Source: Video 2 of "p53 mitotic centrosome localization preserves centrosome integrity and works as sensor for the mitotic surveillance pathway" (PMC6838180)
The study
The authors ask what the tumour suppressor p53 does at centrosomes during mitosis. They remove p53, or keep it away from centrosomes, in nontransformed human cells, tumour cells and mouse cells, and examine centrosomes and cell fate.

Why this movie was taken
It belongs to a set of time-lapse recordings following mitotic cells after different treatments. Here, hTERT-immortalized human dermal fibroblasts (nontransformed) were transfected with siRNA against p53; a companion movie shows fibroblasts given control siRNA. There is one panel, in greyscale transmitted light, with no fluorescent marker, so p53, centrosomes and DNA are not labelled. The legend says phase contrast, the methods say DIC, with a 40x objective at 37 °C. Images were stated to be taken every 6 min; a clock in minutes is printed in the frames, from 0 to 191 min. Some movie frames may be repeats. Scale bar 10 µm.

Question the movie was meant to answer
How does a p53-depleted fibroblast behave once it enters mitosis, what is its fate, and over what time?

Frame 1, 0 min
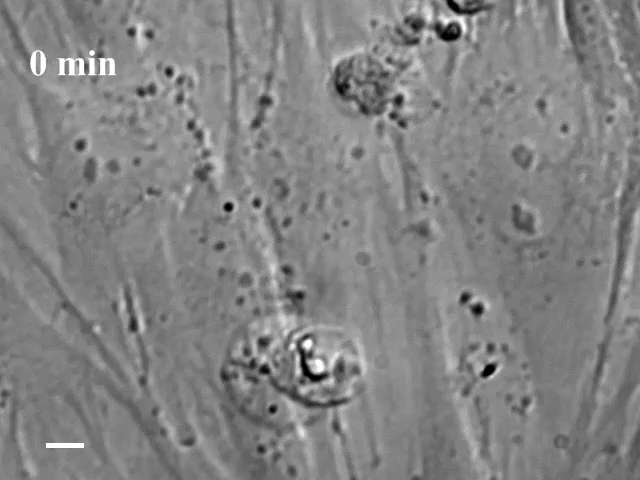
These are human dermal fibroblasts, flat, elongated cells that stay anchored to the dish until division. On entering mitosis, such a cell normally loosens its adhesions and rounds up. Its two centrosomes organise a bipolar spindle, and the assembly checkpoint holds back anaphase until every kinetochore is attached. The cell then divides and respreads, usually within about an hour of nuclear envelope breakdown. p53 is best known as a transcription factor that halts or kills damaged cells, but a pool of it also resides at centrosomes. Here siRNA should have depleted p53, so the experiment asks whether a cell short of it still completes mitosis, stalls or dies. Centrosomes and chromosomes are unlabelled, so spindle defects can only be inferred from cell shape and fate.

At time zero most cells are in interphase: they remain spread, with thin, aligned edges, dark granules that are probably vesicles or lipid droplets, and, to the right, what looks like a large nucleus with two nucleoli. Two cells or cell remnants stand out as rounded. The lower one, about 20 µm across and smooth-edged, contains strongly refractile material and overlaps a granular, rounded neighbour. The upper one is smaller, coarse and lumpy. Either could be mitotic, but detachment or death also rounds cells, and no metaphase plate is clear enough to decide.

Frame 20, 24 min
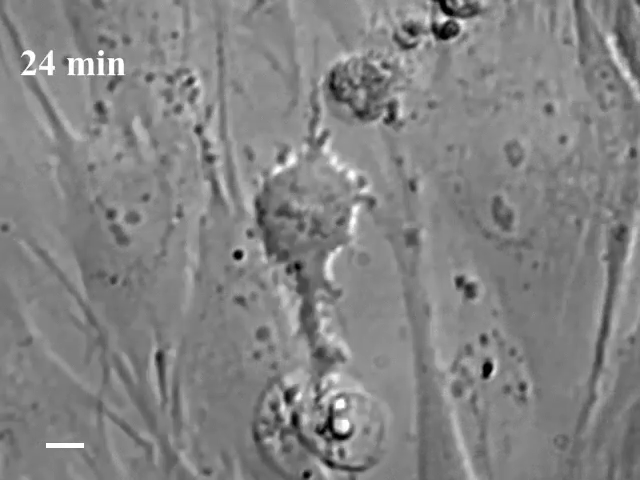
A spread fibroblast between the two rounded bodies now pulls itself together, most likely entering mitosis. At 6 min it is still too flat to tell from its neighbours. By 12 min it is a thicker diamond with distinct edges, and by 24 min a compact body about 25 µm wide, with a bright, knobbly rim and a long tail not yet withdrawn. In other cells, Cdk1 activity dismantles most focal adhesions while RhoA and myosin II tighten the cortex; that probably drives the retraction here, with the thin strands and beads marking remaining attachments or small blebs. Coarse dark texture inside could be condensing chromosomes, but no plate or nuclear envelope is resolved. Early apoptosis also shrinks and blebs cells, so fate must decide.

The two bodies singled out earlier are probably not mitotic: the upper one barely changes, and the lower shifts and its contents reorient without division, suggesting loosely attached, dying cells or remnants.

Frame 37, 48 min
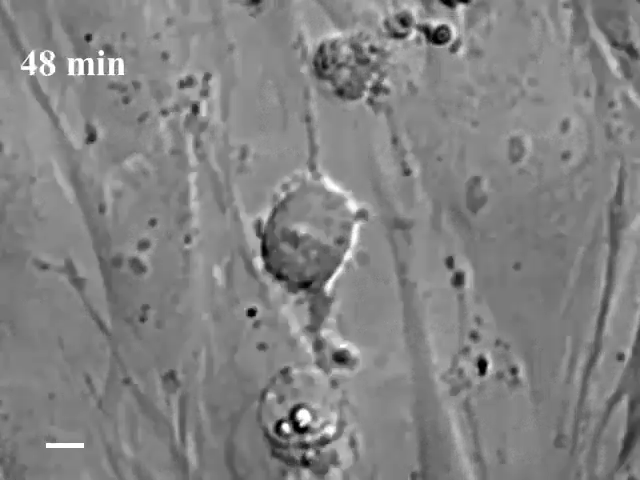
The fibroblast has gone on rounding up and has not divided, so it is most likely in prometaphase or approaching metaphase. Between 24 and 48 min its knobbly margin becomes a tauter, near-spherical outline with beads left mainly on the upper rim, while its tail shortens only from about 27 to 20 µm and still ends in a bead. A thin strand still tethers the opposite side, probably a retraction fibre, which in other cells guides respreading and spindle orientation. A cortex that calms while the body stays about 25 µm wide favours mitosis over apoptosis, where shrinkage and blebbing would intensify.

Inside, the scattered texture gives way by 48 min to an oblique band-like contrast. This may be chromosomes gathering toward a plate, but transmitted light cannot establish alignment or spindle polarity. With rounding under way for only about 36 min, the absence of anaphase does not yet show that p53 loss delays the cell.

The lower body keeps shifting and changing outline without dividing, as expected of a loose, dying cell.

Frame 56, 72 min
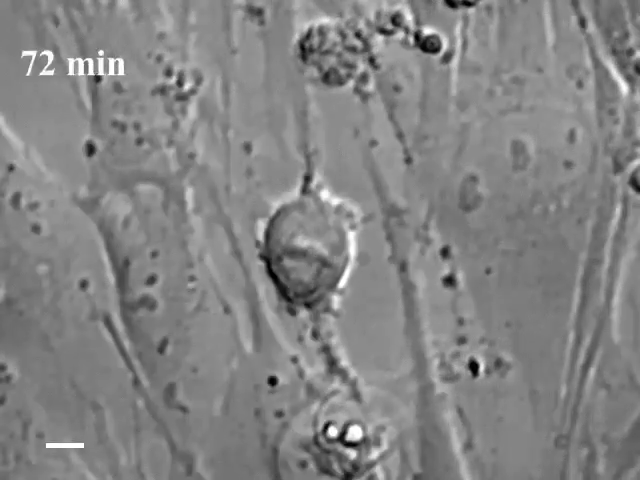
The fibroblast remains rounded and undivided, most likely in metaphase or late prometaphase, with the checkpoint probably still restraining anaphase. Its body stays about 23-25 µm wide, with no elongation and no cleavage furrow. The patchy band inside now crosses the cell from 54 through 66 min, then by 72 min becomes a sharper, gently curved line, roughly perpendicular to its tethers. In the companion control movie the metaphase plate makes a similar dark, ragged band before it splits into two, so this is probably a plate of chromosomes seen edge-on, with the spindle along the former long axis, as retraction fibres favour in other cells. A fold or a boundary between organelles could still look similar, and centrosome number remains unknown.

The tail still spans about 24 µm, thinning into a granular, beaded strand rather than withdrawing. Small blebs dot the rim, but the body is neither shrinking nor breaking up, so death is not evident. About an hour after rounding began this cell has not divided, whereas the control cell had split about 50 min after it began to round. Mitosis is therefore becoming slow, though with one cell of each kind the comparison is only suggestive.

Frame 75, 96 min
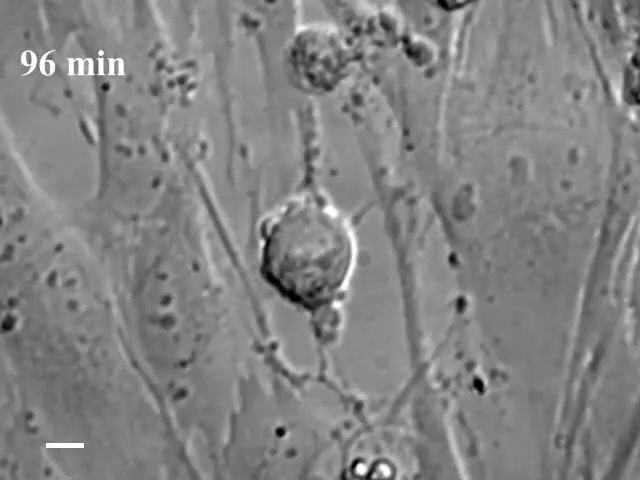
The fibroblast is still held in mitosis: about 84 minutes after rounding began it remains a sphere roughly 24 µm across, with no elongation or cleavage furrow. The companion control cell had divided about 50 minutes after it began to round, so this cell is delayed, probably because the checkpoint is still sensing unattached kinetochores.

The plate-like band is strongest at 84 min, then loses nearly half its contrast and breaks into patches by 90-96 min, leaving only a faint boundary at the same level. Chromosomes may be starting to scatter from the plate. In other cells held in metaphase, plates break down through partial loss of sister cohesion (PMC3149067), and fragmented centrosomes could have a similar effect; a spindle that tilted, or a band that was never chromatin, would look the same.

The cortex is restless. Small beads still dot the rim at 78 min; by 84 min a bleb about 5 µm across stands on one shoulder, at 90 min it has gone and a similar one sits on the opposite shoulder, and by 96 min a bulge of about 8 µm swells where the thinning tail joins the body. Local weakening of the actomyosin cortex probably lets cytoplasm push out; without shrinkage or fragmentation, this is not yet apoptosis.

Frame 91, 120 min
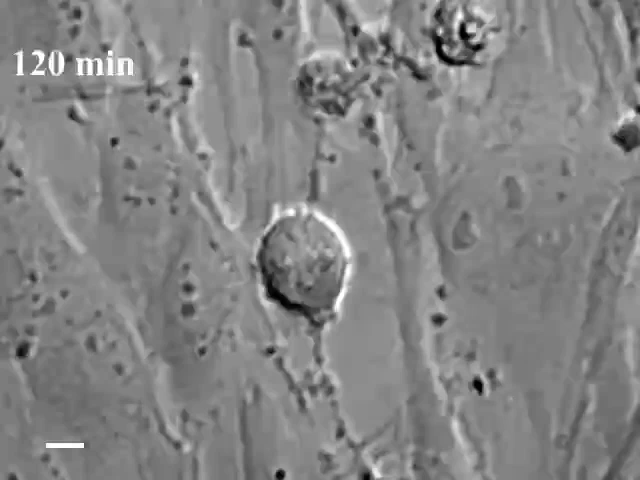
The fibroblast still has not left mitosis. About 108 minutes after rounding began it remains roughly 24 µm wide, with no anaphase elongation, furrow or respreading. That is about twice the time the companion control cell took from rounding to two daughters, so a prolonged checkpoint arrest is increasingly likely, although one cell of each kind cannot show that p53 loss is responsible.

Its cortex is unstable but recovers. The bulge at the tail base is replaced by one on the neighbouring flank at 102 min, a flattened bleb higher up at 108 min and another on the opposite side at 114 min, while the base is drawn into a cone. By 120 min the body is rounder and mostly smooth. Blebs that come and go suggest actomyosin repeatedly rebuilding a weakened cortex under pressure, rather than the progressive fragmentation of apoptosis.

Inside, a weak, patchy band is still suggested at 102-108 min, then is lost among scattered flecks by 114-120 min. Chromosomes may be failing to hold a plate, but spindle rotation or moving organelles could also explain this.

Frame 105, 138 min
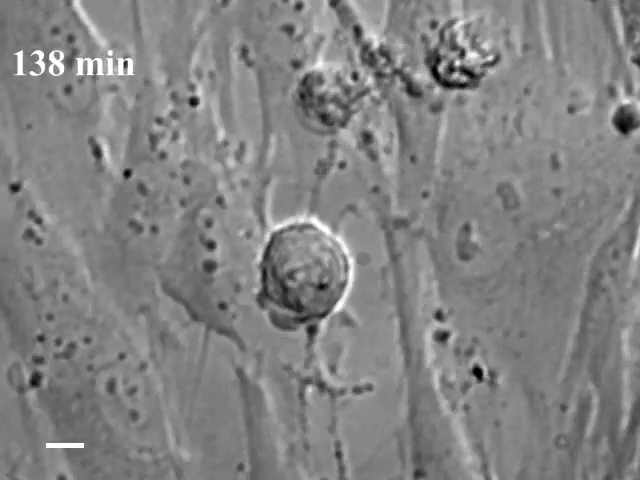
The fibroblast remains arrested, about 126 minutes after rounding began: it is still a sphere roughly 24 µm across, without anaphase elongation, a furrow or respreading. That is more than twice the time the companion control cell needed to divide, which fits sustained checkpoint signalling, though a single pair of cells cannot tie it to p53.

Its cortex keeps failing locally and repairing. A lumpy bulge at the tail base at 126 min has gone by 132 min, when that base is a narrow stalk and a thin crescent-shaped bleb lifts from one flank. By 138 min the crescent is gone and a new bleb, about 10 µm long, sits on the opposite lower side. Body size holds, so this is still not apoptosis.

Inside, the earlier plate-like band does not clearly return. Coarse, curved flecks fill the cell at 126 and 138 min, and the thin, straight lines seen at 132 min are faint and no stronger than the texture around them. Scattered chromosomes would look like this, but so would a plate turned face-on or moving organelles.

The tethers thin into beaded, branching strands, probably residual retraction fibres.

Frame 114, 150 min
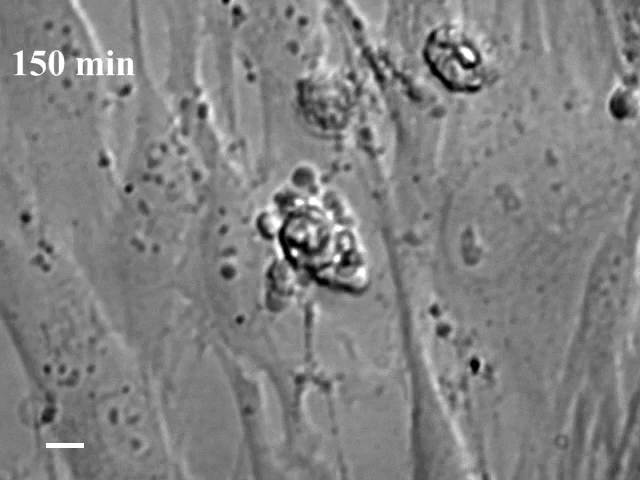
The fibroblast appears to be dying, most likely by apoptosis directly from mitosis, without any visible division. Between 138 and 144 min, about 130 minutes after rounding began, the smooth sphere collapses into a smaller, angular, highly refractile body about 20 µm across with a bulging flank, and its upper tether seems to have parted. By 150 min many rounded blebs, about 5-8 µm across, surround a dense, lobed remnant still held by the lower stalk. Unlike the earlier blebs, these coincide with loss of the spherical body.

In other cells, MCL1 is progressively lost during mitotic arrest, which removes a brake on mitochondrial apoptosis (PMC9984497); caspases then cleave ROCK1, and forceful myosin contraction drives such blebbing (PMC8087448). That is a probable route here, and one that need not involve p53's transcriptional killing. Two lobes in the remnant could hint at an abortive division, but no anaphase or furrow was captured; respreading would argue against death. The companion control cell divided and its daughters respread, so the fates differ as p53 loss would predict, but one cell of each kind cannot prove the cause.

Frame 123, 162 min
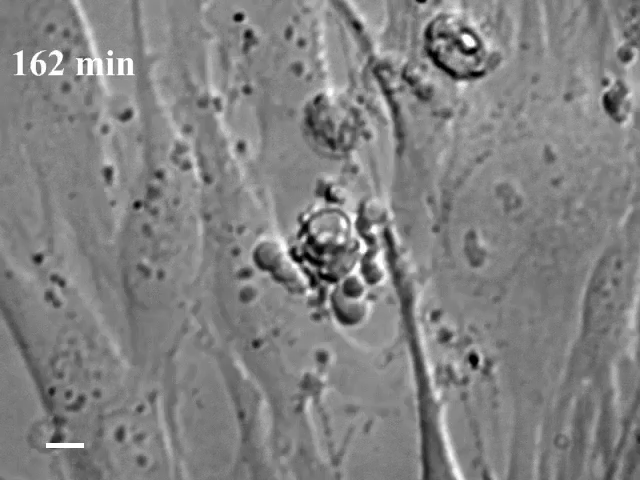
The fibroblast is now breaking apart, which makes apoptosis from mitosis, without a completed division, the most likely fate. By 156 min its two-lobed remnant has become a raspberry-like cluster of small blebs, and the lower stalk has broken up, leaving beads on the dish. By 162 min a compact core about 18 µm across, holding a rounded refractile body, is ringed by fewer, larger, smooth blebs of about 6-10 µm, some in pairs or chains. The two lobes have not become daughter cells, which weakens the hint of an abortive division.

Caspase-driven actomyosin contraction probably powered the early blebbing. The larger blebs may have merged or swollen as their cortex failed, and some may be pinching off as apoptotic bodies, though separation is not resolved. Swelling could also mark early secondary necrosis; a membrane-integrity dye would tell.

Neighbours are changing too. The process beside the corpse, now touched by some blebs, has narrowed from about 5 to 3 µm and gained contrast since 150 min, as if contracting into a cord. On the other side a spread fibroblast's nucleus has moved about 7 µm, continuing a migration that began before the death. Neither shows engulfment.

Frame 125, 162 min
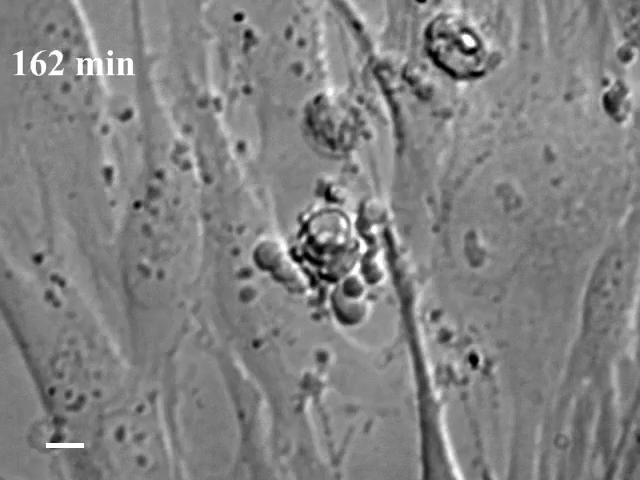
The dying fibroblast shows no change here, because the clock still reads 162 min and these frames repeat the same recorded moment. The stillness therefore doesn't mean blebbing has stopped, and it says nothing about whether the blebs are swelling, merging or detaching.

One feature in this moment bears on the open question of secondary necrosis. A very faint, curved outline roughly 15 µm across extends below the lowest bleb toward the neighbouring fibroblast's process. It could be a thin-walled, watery blister, which in other dying cells forms when the membrane lifts from a failed cortex. More probably it is the thin margin of a spread cell lying beneath: a similar faint arc was already close to this place at 156 min, before the large bleb above it had formed, and one neighbour's nucleus has moved about 12 µm since 138 min, toward the ground below the corpse. Secondary necrosis therefore gains little support from this outline.

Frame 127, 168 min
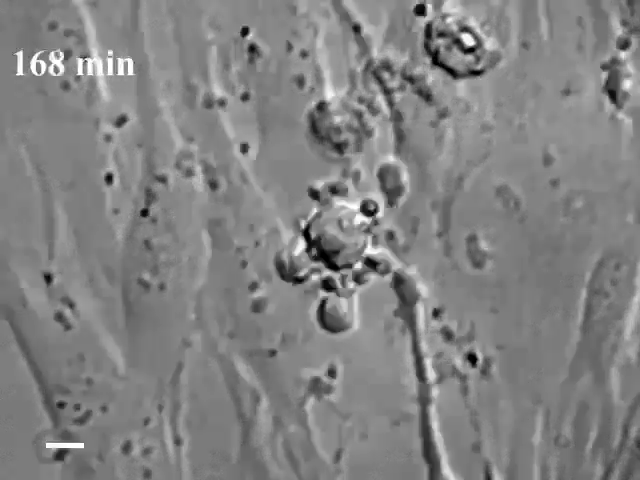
The dying fibroblast is still rearranging its blebs, with no sign of recovery. Its core stays about 17 µm across, but the rounded body inside is no longer distinct. The paired blebs on one flank draw into a single lump, perhaps by fusion or retraction, and one large bleb hangs alone below the core.

The neighbour's process, which had been narrowing to a cord beside the remnant, has probably snapped or let go. It now ends in a thickened, club-like tip some 13 µm further back, bent toward the blebs, as a process under tension would recoil. An oval body of about 8 by 11 µm lies apart from the core, in line with a thin edge descending from above. It may be the swollen other end of that process, or a shed apoptotic body. Contact with the corpse, or early engulfment, is possible but not shown.

The faint outline below the blebs is no longer visible. The thin margin of a spread cell may have shifted, or heavier compression may hide so weak an edge; a collapsed blister is less likely, and lysis remains unproven.

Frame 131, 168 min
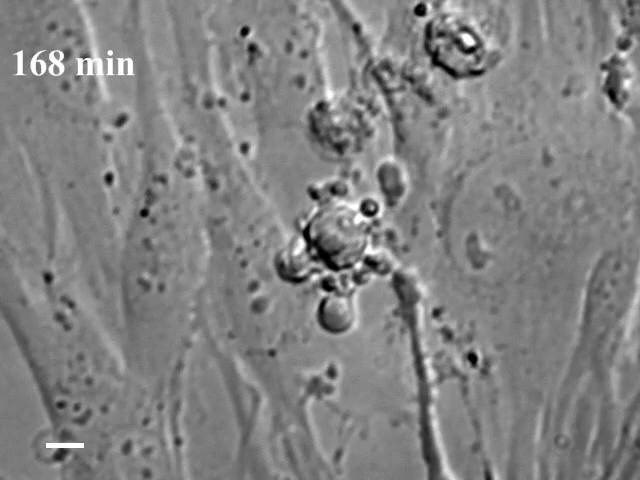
The dying fibroblast shows no real change, because the clock still reads 168 min and this is the same recorded moment with less compression. It therefore says nothing about the pace of death, but it does sharpen two open questions.

The faint outline below the lowest bleb is still missing, although the equally delicate edge of a neighbour's large nucleus, with its nucleoli, is now clear. Compression is thus a weaker explanation for its loss; the thin margin of a spread cell that has shifted fits better than a blister, because a like arc was present at 156 min before this bleb. The core and the lowest bleb, about 9-10 µm wide, keep crisp, refractile borders, which argues against complete lysis, though only a permeability dye could show whether the membrane is sealed.

The oval body does lie in line with a thin process descending from above, so the other swollen end of the snapped neighbour process remains a good explanation, and shedding of apoptotic bodies is not established.

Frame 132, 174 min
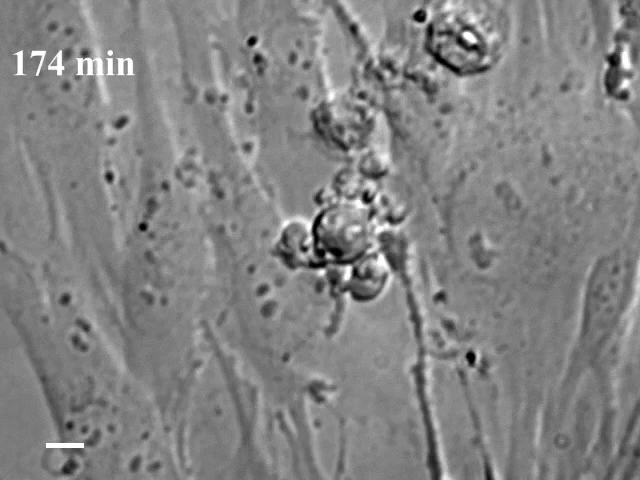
The dying fibroblast is still actively reshaping its surface, with no respreading or daughter cells, so death remains the best reading. Its core is slightly smaller, about 15-16 µm, and still sharply bordered, which argues against complete lysis. The isolated lowest bleb is gone from its place, and one about 10 µm wide, containing granular material, now sits against the core's lower flank. The same bleb may have been drawn in, or replaced. A new strand about 10 µm long hangs nearby, perhaps a membrane tether. Two blebs of 7-8 µm now bridge toward the lumpy remnant above. The oval body has vanished from its site and may be one of these, rounded up, so its origin stays unsettled.

The neighbour's club-like tip has moved some 8-9 µm back toward the corpse and broadened into a wedge beside it. That weakens simple snapping and recoil: the process is probably extending or still tethered. Fibroblasts can engulf apoptotic cells, but no engulfment is visible.

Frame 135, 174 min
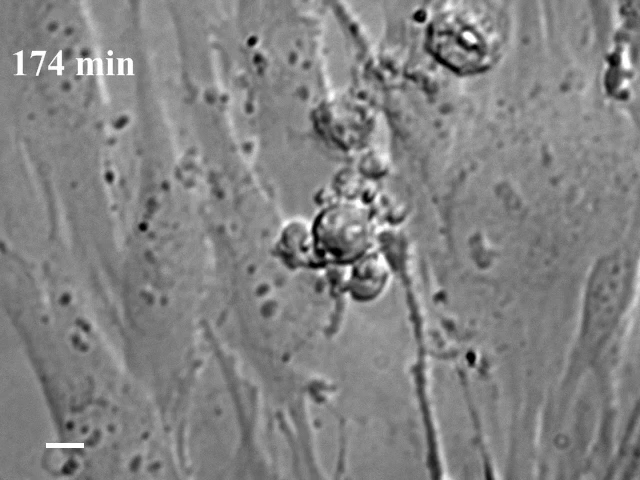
The dying fibroblast shows no change here, because the clock still reads 174 min and these frames repeat one recorded moment. The stillness therefore says nothing about whether blebbing has slowed or the membrane has finally failed.

This moment does limit what can be said about clearance. The neighbour's process ends in a wedge against the core's flank, but a bright rim, which could be a phase or DIC edge effect, runs between them, and no cup or membrane fold wraps the core or its blebs. Contact or overlap is thus possible, while engulfment remains unsupported. The core keeps a sharp border and patchy, refractile contents. These could include condensed chromatin or vacuoles, but without a DNA label they cannot show whether the chromosomes were ever separated before death.

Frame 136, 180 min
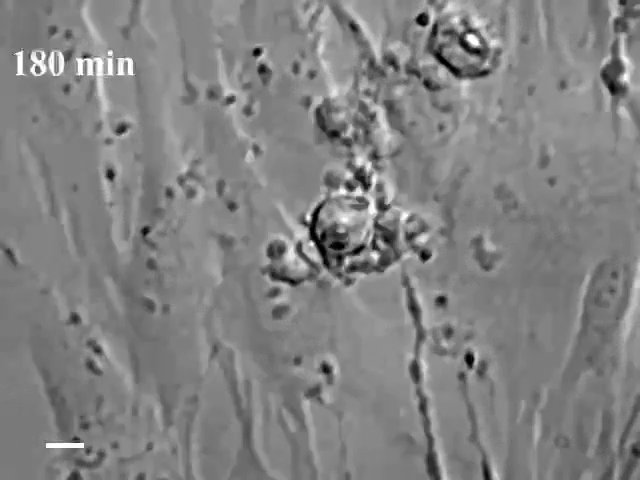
The dying fibroblast is still remodelling its blebs 36 minutes after its spherical body collapsed, with no sign of respreading or late division. Its core holds at about 16 µm and keeps a crisp border, so the shrinkage has slowed and complete lysis remains unlikely. The granular bleb of about 10 µm beneath it has gone, along with the hanging strand, and a lumpy skirt of small bodies now runs around the core's lower flank. The bleb has probably been drawn in or broken up rather than shed intact. On the opposite flank the bleb cluster shifts slightly outward, and a rounded body of about 5-6 µm stands out on it, perhaps a forming apoptotic body.

The neighbour's wedge is no longer distinct; its process reaches the lumpy material as a thinner, more beaded strand. Such beading suggests tension or local membrane instability and lends no support to my earlier idea that it was extending. Heavier compression obscures the junction, so engulfment can be neither shown nor excluded.

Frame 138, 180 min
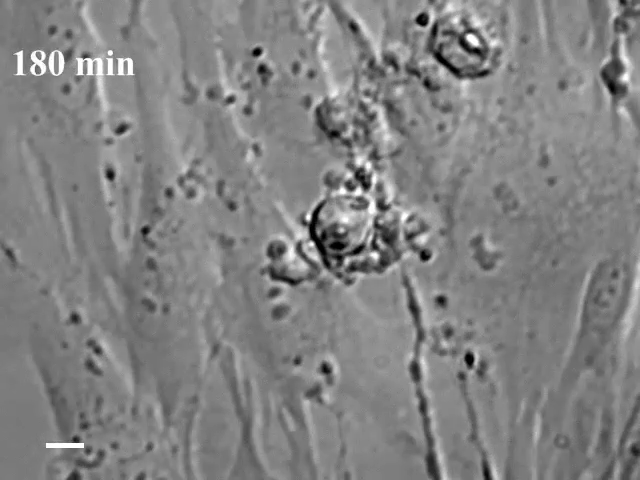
The dying fibroblast shows no change here: the clock still reads 180 min, and this is the same recorded moment with less compression, so the stillness says nothing about whether blebbing has slowed.

The clearer view does bear on clearance. The neighbour's beaded process narrows as it meets the corpse's lower flank, with no cup or sheet of membrane around the core. A second neighbour, whose nucleus has moved about 19 µm since 138 min, now lies on the dish just below the corpse, and a faint thin edge there is probably its leading margin. That looks like a fibroblast migrating into vacated ground rather than engulfment, although a thin flap could escape transmitted light. The skirt resolves into separate lobes of roughly 3-5 µm, which fits the large granular bleb having broken into smaller ones better than its being drawn in whole.

The core keeps a sharp edge and holds a dark inclusion about 5-6 µm across. This could be condensed chromatin, as in other apoptotic cells, or a vacuole; without a DNA label, it cannot tell us how the chromosomes were arranged at death.

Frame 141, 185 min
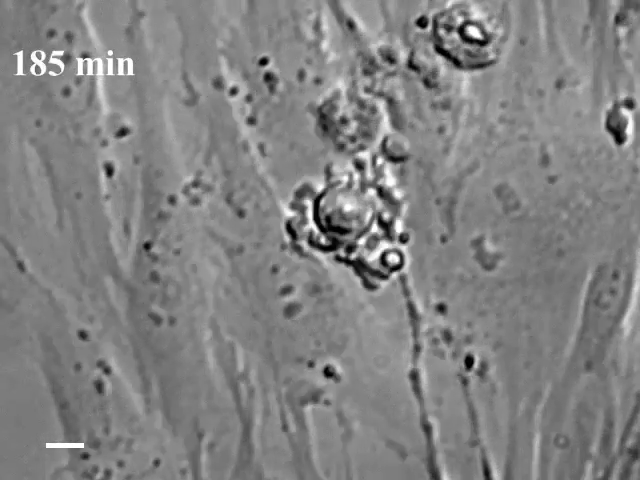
The dying fibroblast is still moving as an attached, contracting remnant about 41 minutes after its collapse, rather than drifting apart as freed apoptotic bodies. The outlying lumpy cluster on one flank now hugs the core, the projecting cluster on the opposite flank has also pulled in, and the core itself sits about 4 µm nearer the granular body above. Residual cortical contraction or tension in membrane tethers would explain this, although passive drift of a loosened remnant could contribute. The core keeps a sharp edge at roughly 15-16 µm, so gross lysis still isn't apparent.

Its dark inclusion has given way to a shaded crescent along the lower edge, which makes a fixed chromatin mass less secure; rotation or refocusing could do the same. A refractile, ring-like body of about 6 µm now sits where the neighbour's beaded process meets the corpse. It could be a bleb, a vacuole or a swollen process tip, but no cup encloses it, so engulfment remains unsupported.

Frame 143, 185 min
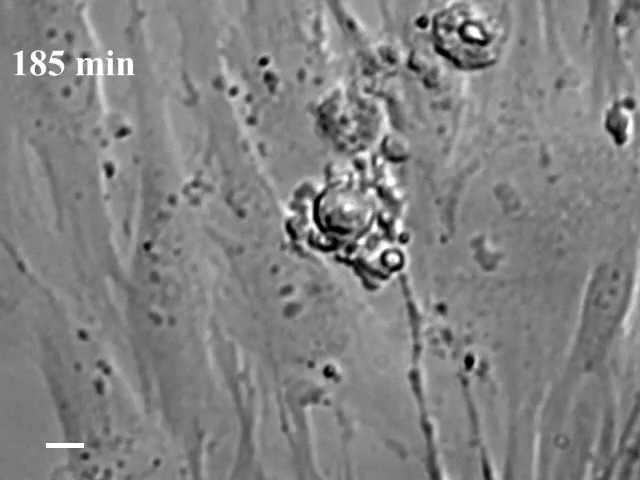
The dying fibroblast shows no change here: the clock still reads 185 min and this is the same recorded moment, so the stillness does not mean that contraction or blebbing has ended.

This moment does offer a small clue about the state of the fragments. A smooth, pale disc of about 7 µm lies between the core and the granular body above, looking much less refractile than the ring-like body at the lower edge. It could be a bleb that has taken up water or lost dense contents, as happens in other cells when apoptotic fragments begin secondary necrosis. A difference in height relative to the focal plane would produce the same contrast, and the disc may not come from this cell at all. The core's border remains crisp, so any such failure would be local, and only a membrane-permeability dye could confirm it.

